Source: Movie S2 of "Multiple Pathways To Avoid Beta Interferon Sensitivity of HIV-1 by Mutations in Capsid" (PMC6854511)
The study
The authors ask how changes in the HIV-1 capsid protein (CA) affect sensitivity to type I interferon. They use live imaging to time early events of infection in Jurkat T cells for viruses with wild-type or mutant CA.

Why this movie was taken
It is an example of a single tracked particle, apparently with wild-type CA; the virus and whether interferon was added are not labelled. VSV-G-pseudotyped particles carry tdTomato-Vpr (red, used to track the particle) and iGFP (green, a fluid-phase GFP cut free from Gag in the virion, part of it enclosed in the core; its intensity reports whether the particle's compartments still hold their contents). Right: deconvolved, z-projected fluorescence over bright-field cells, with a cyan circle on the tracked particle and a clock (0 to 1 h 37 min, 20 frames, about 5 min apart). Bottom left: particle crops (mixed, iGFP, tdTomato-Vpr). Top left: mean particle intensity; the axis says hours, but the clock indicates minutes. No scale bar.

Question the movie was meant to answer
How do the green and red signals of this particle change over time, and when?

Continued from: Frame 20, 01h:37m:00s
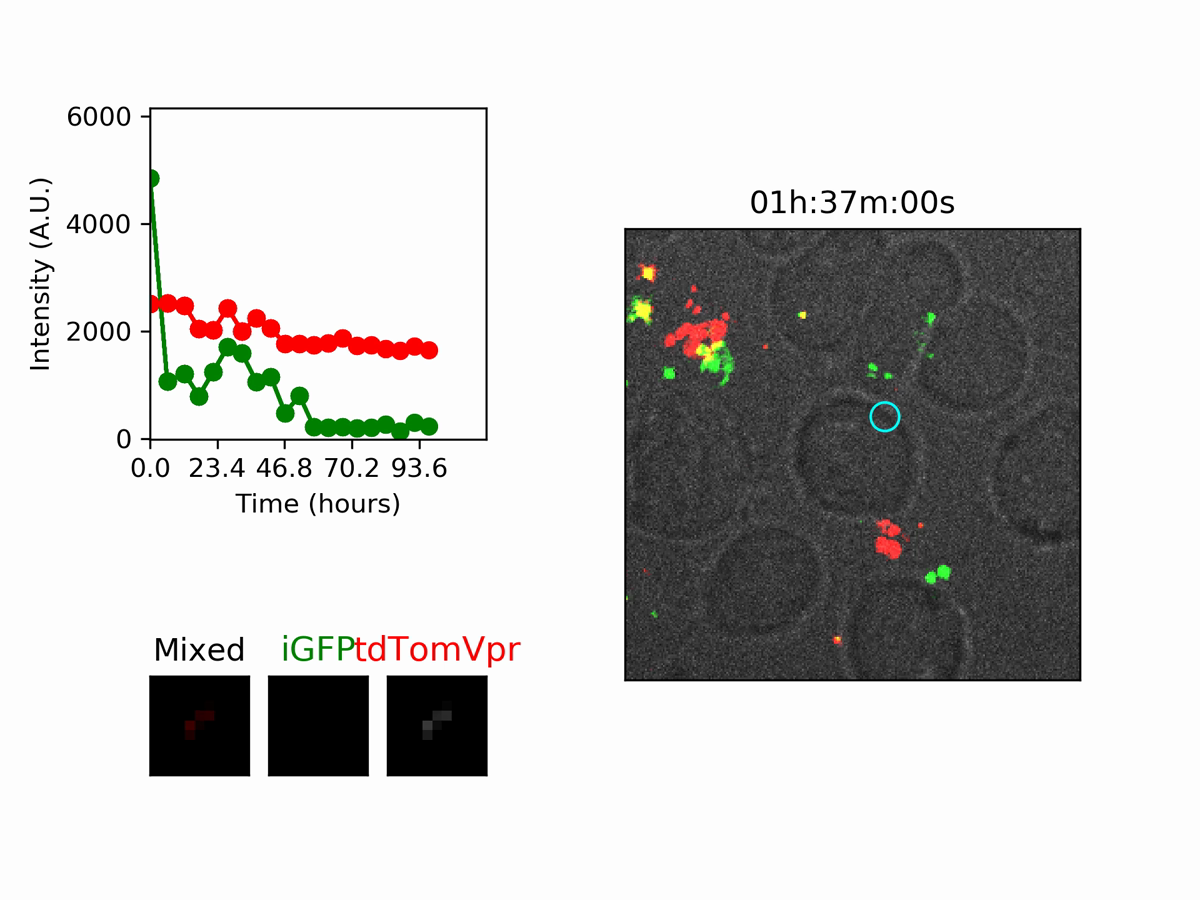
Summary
HIV-1 carries free GFP in two compartments: between envelope and capsid, and inside the capsid. In other work, fusion empties the first and loss of capsid integrity empties the second [PMC5977268], while tdTomato-Vpr marks the core. Here a virion at a Jurkat cell's margin most likely fused within 6 min: iGFP fell from about 4,850 to 1,070 while Vpr stayed near 2,500. Some iGFP then persisted, fluctuating between about 800 and 1,700 until 42 min, consistent with a closed capsid holding a core pool. It fell to 480 at 47 min, rebounded to 800 at 52 min, and reached about 220 at 57 min. It stayed near that floor until 1 h 37 min, so the capsid probably lost integrity, finally at 52-57 min. Vpr briefly brightened at 67 min without any iGFP, so defocus does not explain the loss. Vpr faded unevenly to a faint remnant. The particle kept changing position over the cell; microtubule transport, cell rolling or both could explain this. Nuclear entry and productive infection are not shown.

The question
The particle loses iGFP in two main stages. The first loss, about 78%, falls between 0 and 6 min; the second runs from 42 to 57 min, with lasting loss from 57 min. tdTomato-Vpr holds for 12 min, fluctuates, steps down at 42-47 min and then drifts lower. Its plotted mean falls by one third but includes a large background; its spot loses about nine tenths of its brightness. The traces, with the crops at 0, 27, 57, 67 and 97 min, answer the signal question clearly, within 5-6 min sampling. The biology is answered only partly: fusion followed by capsid opening 46-57 min later is the best reading, but acid quenching, lysosomal degradation and tracking error remain possible, and bleaching may contribute. One unlabelled particle says nothing about CA mutants or interferon.

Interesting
1. iGFP rises from about 800 to 1,700 between 17 and 27 min, while the Vpr spot also brightens, at least 1.6-fold. Changing focus probably explains much of this; relief of acid quenching, which would challenge early fusion, could add to it. Confidence in a biological cause is low. A pH-insensitive fluid marker, or bafilomycin and a fusion-defective envelope, would test it.

2. The second iGFP loss spans 42-57 min, with a rebound at 52 min. The Vpr spot dips and rebounds too, so focus may split one rapid release; a small defect leaking before full opening is the alternative. Confidence in a leak is low. Imaging every few seconds, with a capsid-binding probe such as labelled cyclophilin A, would separate release from lattice loss.

3. A little Vpr signal persists for 40 min after iGFP reaches its floor, but most is lost. In other cell types, fluorescent Vpr leaves fused cores over minutes to an hour [PMC4625717]. Two stationary particles outside the cells also lose Vpr while keeping iGFP, and two dim ones slowly lose iGFP, so bleaching may contribute. The decline is secure; its cause is not. Bleaching curves from immobilised, unfused virions, with a genome or integrase label, would distinguish these.

